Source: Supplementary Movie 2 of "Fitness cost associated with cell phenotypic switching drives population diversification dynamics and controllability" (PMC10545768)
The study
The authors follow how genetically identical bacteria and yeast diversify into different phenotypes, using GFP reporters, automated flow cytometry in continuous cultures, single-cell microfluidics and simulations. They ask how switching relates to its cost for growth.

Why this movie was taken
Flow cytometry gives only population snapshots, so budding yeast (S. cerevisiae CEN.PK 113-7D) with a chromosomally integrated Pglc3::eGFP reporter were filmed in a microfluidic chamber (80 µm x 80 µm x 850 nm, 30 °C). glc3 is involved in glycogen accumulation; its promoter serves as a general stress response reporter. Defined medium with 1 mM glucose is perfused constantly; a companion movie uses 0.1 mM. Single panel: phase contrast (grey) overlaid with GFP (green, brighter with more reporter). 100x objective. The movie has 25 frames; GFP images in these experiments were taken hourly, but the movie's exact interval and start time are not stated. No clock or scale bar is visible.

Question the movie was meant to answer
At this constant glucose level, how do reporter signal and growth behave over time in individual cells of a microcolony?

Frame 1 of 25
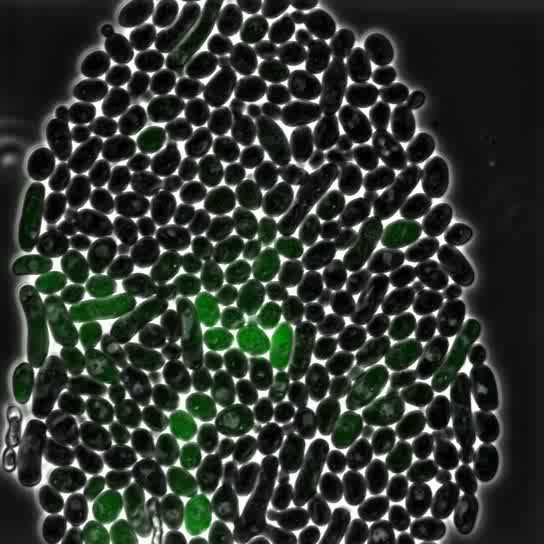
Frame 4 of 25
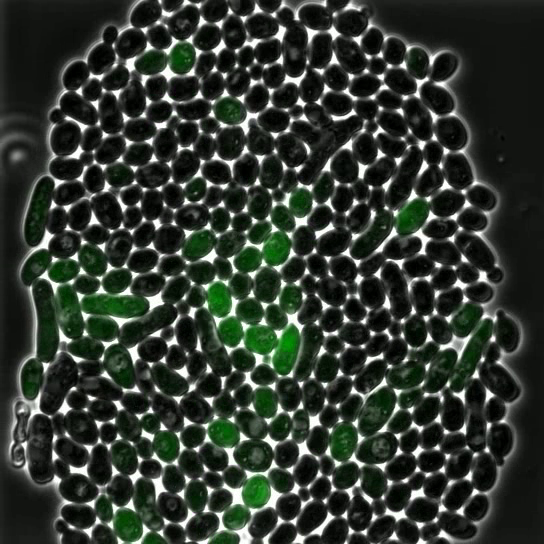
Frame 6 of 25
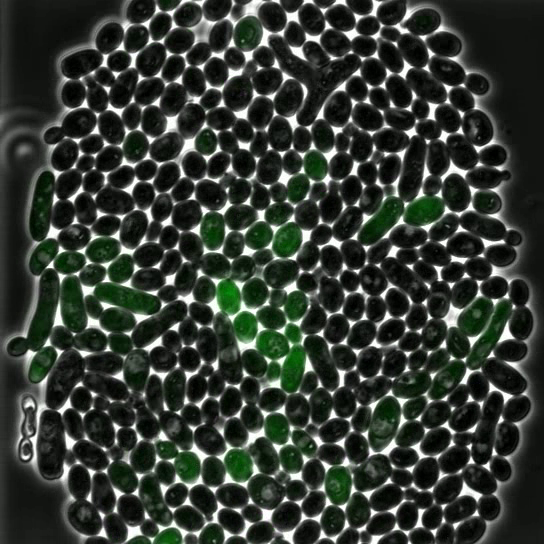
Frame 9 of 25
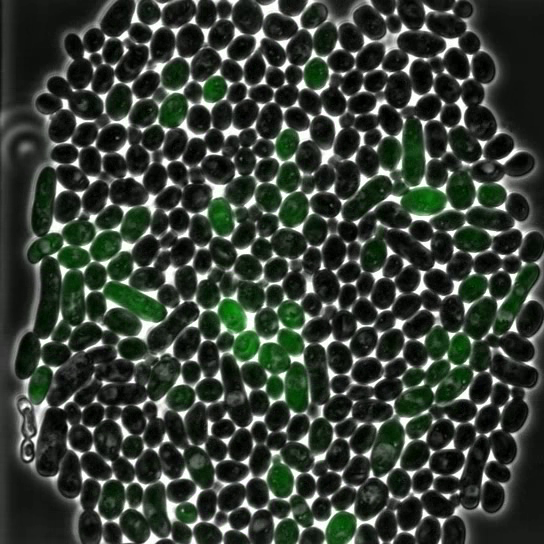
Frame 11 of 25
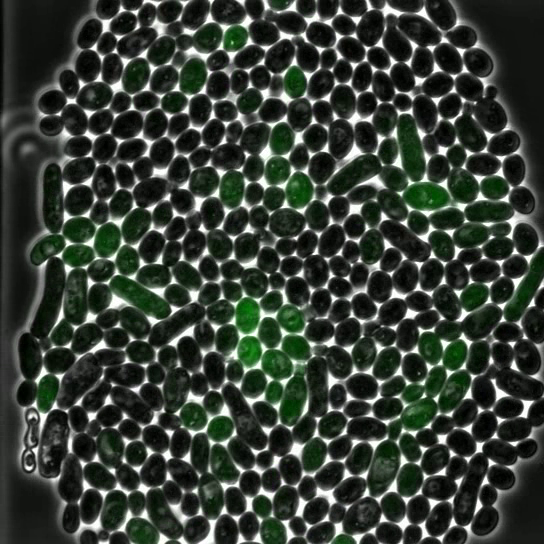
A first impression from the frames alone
Colony expansion does not visibly slow although the induced share about triples. Frames: a lit upper cell in frames 1-5 recedes from the flow centre by very roughly 10-15% per frame; the round lit cell above the central pair in frames 20-25 recedes at a similar or slightly higher rate. These are by-eye estimates from contact sheets and depend on the assumed centre. The notes put the lit share at about 8% early and 26% late. Inference: if induction carried a large growth cost, expansion should fall; either the cost per cell is small or brief, dark cells supply nearly all growth, or the brightening cells were already slow. This bears directly on switching versus growth cost.

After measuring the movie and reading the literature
Colony growth barely slows as stress-marked cells triple
In one filmed yeast colony the share of stress-marked cells roughly tripled with no clear slowing of the colony's spread, yet brighter patches grew about 30% slower than dark ones, and that difference predicts only a 10-13% slowing, so the steady spread does not show that the stress response is cheap.

Does a yeast colony slow down as more of its cells switch on a stress reporter? The first reader saw lit cells leave the centre equally fast early and late while the lit share tripled, and suggested that switching may be cheap.

What was not tested comes first. This is one colony. No other movie of the paper can repeat it. Individual lit cells were not scored for arrest, and cause could not be ordered: the lag test had no power.

The raw facts hold. Lit cells rise from 6.5% to 20%, and the tracked cells recede 10.6-14.4% per frame. But those cells sit in a fast part of the colony. Vertical stretching stays at 0.06-0.08 per frame while horizontal strain drifts from zero to -0.017, so vertical tracks overstate late areal growth.

Areal expansion across the four quarters is 0.076, 0.070, 0.064, 0.067 per frame, a change of -12% with an interval from -26% to +7%. A smooth-field estimate does fall, from 0.079 to 0.053, but before GFP rises, and then stays flat while GFP nearly doubles. A modest slowing is therefore possible, and none can be tied in time to induction.

How large a fall should be expected? Bright neighbourhoods expand less than dark ones in 21 of 24 frame pairs, 0.056 against 0.081. The correlation is negative in 22 of 24 pairs after adjusting for position; with a mirrored GFP map it is negative in 12 of 24. A uniform synthetic stretch gives a flat curve. The correlation is weak (about -0.11), some epochs are not monotonic, and bright cells are matched more often than dark ones, 72% against 43%.

Fitted only in the middle frames and applied to early and late GFP distributions, this relation predicts -9%; fitted in all frames, -13%. Even total arrest of the brighter neighbourhoods predicts only -15%. A nearly constant colony rate is thus compatible with a real local growth deficit and cannot be used to argue that the cost is small.

The paper says lit cells in this movie stop growing, but I found no measurement of it; its growth-cost figure covers E. coli only. Triangles of three lit cells still expand, 0.052 with interval 0.018-0.087 (n=109), overlapping that of dark triangles. That argues against general arrest, not against arrest of single cells.

A negative link between stress-marker level and growth is established for Tsl1, and local growth has been mapped in yeast monolayers. This is a further case of a known relation, and a caution about reading cost from colony expansion.

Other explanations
1. Induction has almost no cost (about 8%). For: no clear fall after pair 7; intervals of all-lit and all-dark triangles overlap. Against: negative in 21 of 24 pairs, mirrored and uniform-stretch nulls flat.
2. Lit cells arrest and dark cells make all growth, as the paper's text says (about 12%). For: predicts -15%, not distinguishable from -12%. Against: triangles of three lit cells still expand 0.052 (CI 0.018-0.087, n=109); fully lit Movie 1 cells bud and enlarge. Single arrested cells are not excluded, because no individual lit cell was scored for budding over time.
3. Direction reversed or shared cause: slow growth concentrates GFP, or local glucose or cell age drives both. This concerns mechanism, not the total, and is open. Lag test uninformative: rho -0.08 to -0.12, each ±0.05, from two frames before to two after. Simple position is not enough (22 of 24 after adjustment); glucose was not imaged.
4. The tracks mislead: true in part.
5. Tracking bias makes lit areas look slow: not fully excluded, since bright cells are matched at 72% and dark at 43%. Lost cells are mostly fast movers (seen by eye), so the effect on dark-area rates is uncertain. Synthetic control flat, but it lacks real shape change. About 5%.

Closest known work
Nearest: PMC3348152 (opened, passages): Tsl1 abundance marks slow growth in separate yeast microcolonies. Same: negative relation between a carbohydrate-storage stress marker and growth. Differs: Tsl1, isolated microcolonies. Left as new: only the size of the relation for Pglc3 within one dense colony, and that colony expansion is insensitive to it.
PMC6241136 (opened, passages): negative growth-Tsl1 correlation dependent on cAMP/PKA and Msn2. Same relation, with mechanism; different assay.
PMC6624017 (opened, passages): yeast monolayers in microfluidic chambers, local velocity and growth related to gene expression along glucose gradients. Same kind of measurement; differs in long dead-end chambers and glucose-transport genes. It also supports the shared-cause rival of local glucose depletion.
PMC10545768 (source, opened): asserts lit cells stop growing; no local or colony growth measurement seen.
PMC9678356: seen only as a search abstract.

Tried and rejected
Affine fits with robust inliers and prior-warped refinement lost the fast central columns; their fall in divergence was not used. Unconstrained graph matching gave false downward clusters at the top, replaced by forward-backward matching. First segmentations failed by hole filling. Lag test inconclusive. Dose curve from pairs 1-6 alone is not monotonic and its prediction includes zero. My first figure of "about 40% slower" came from pooled extreme bins; the within-pair comparison gives 31% and replaces it. Lit share is lower in small segments (10% against 46% in 700-1000 px segments, >20, late), but these may be buds or fragments, so age was not inferred. Movie 3 matching was sparse (81-176 cells per pair). One script failed on syntax.

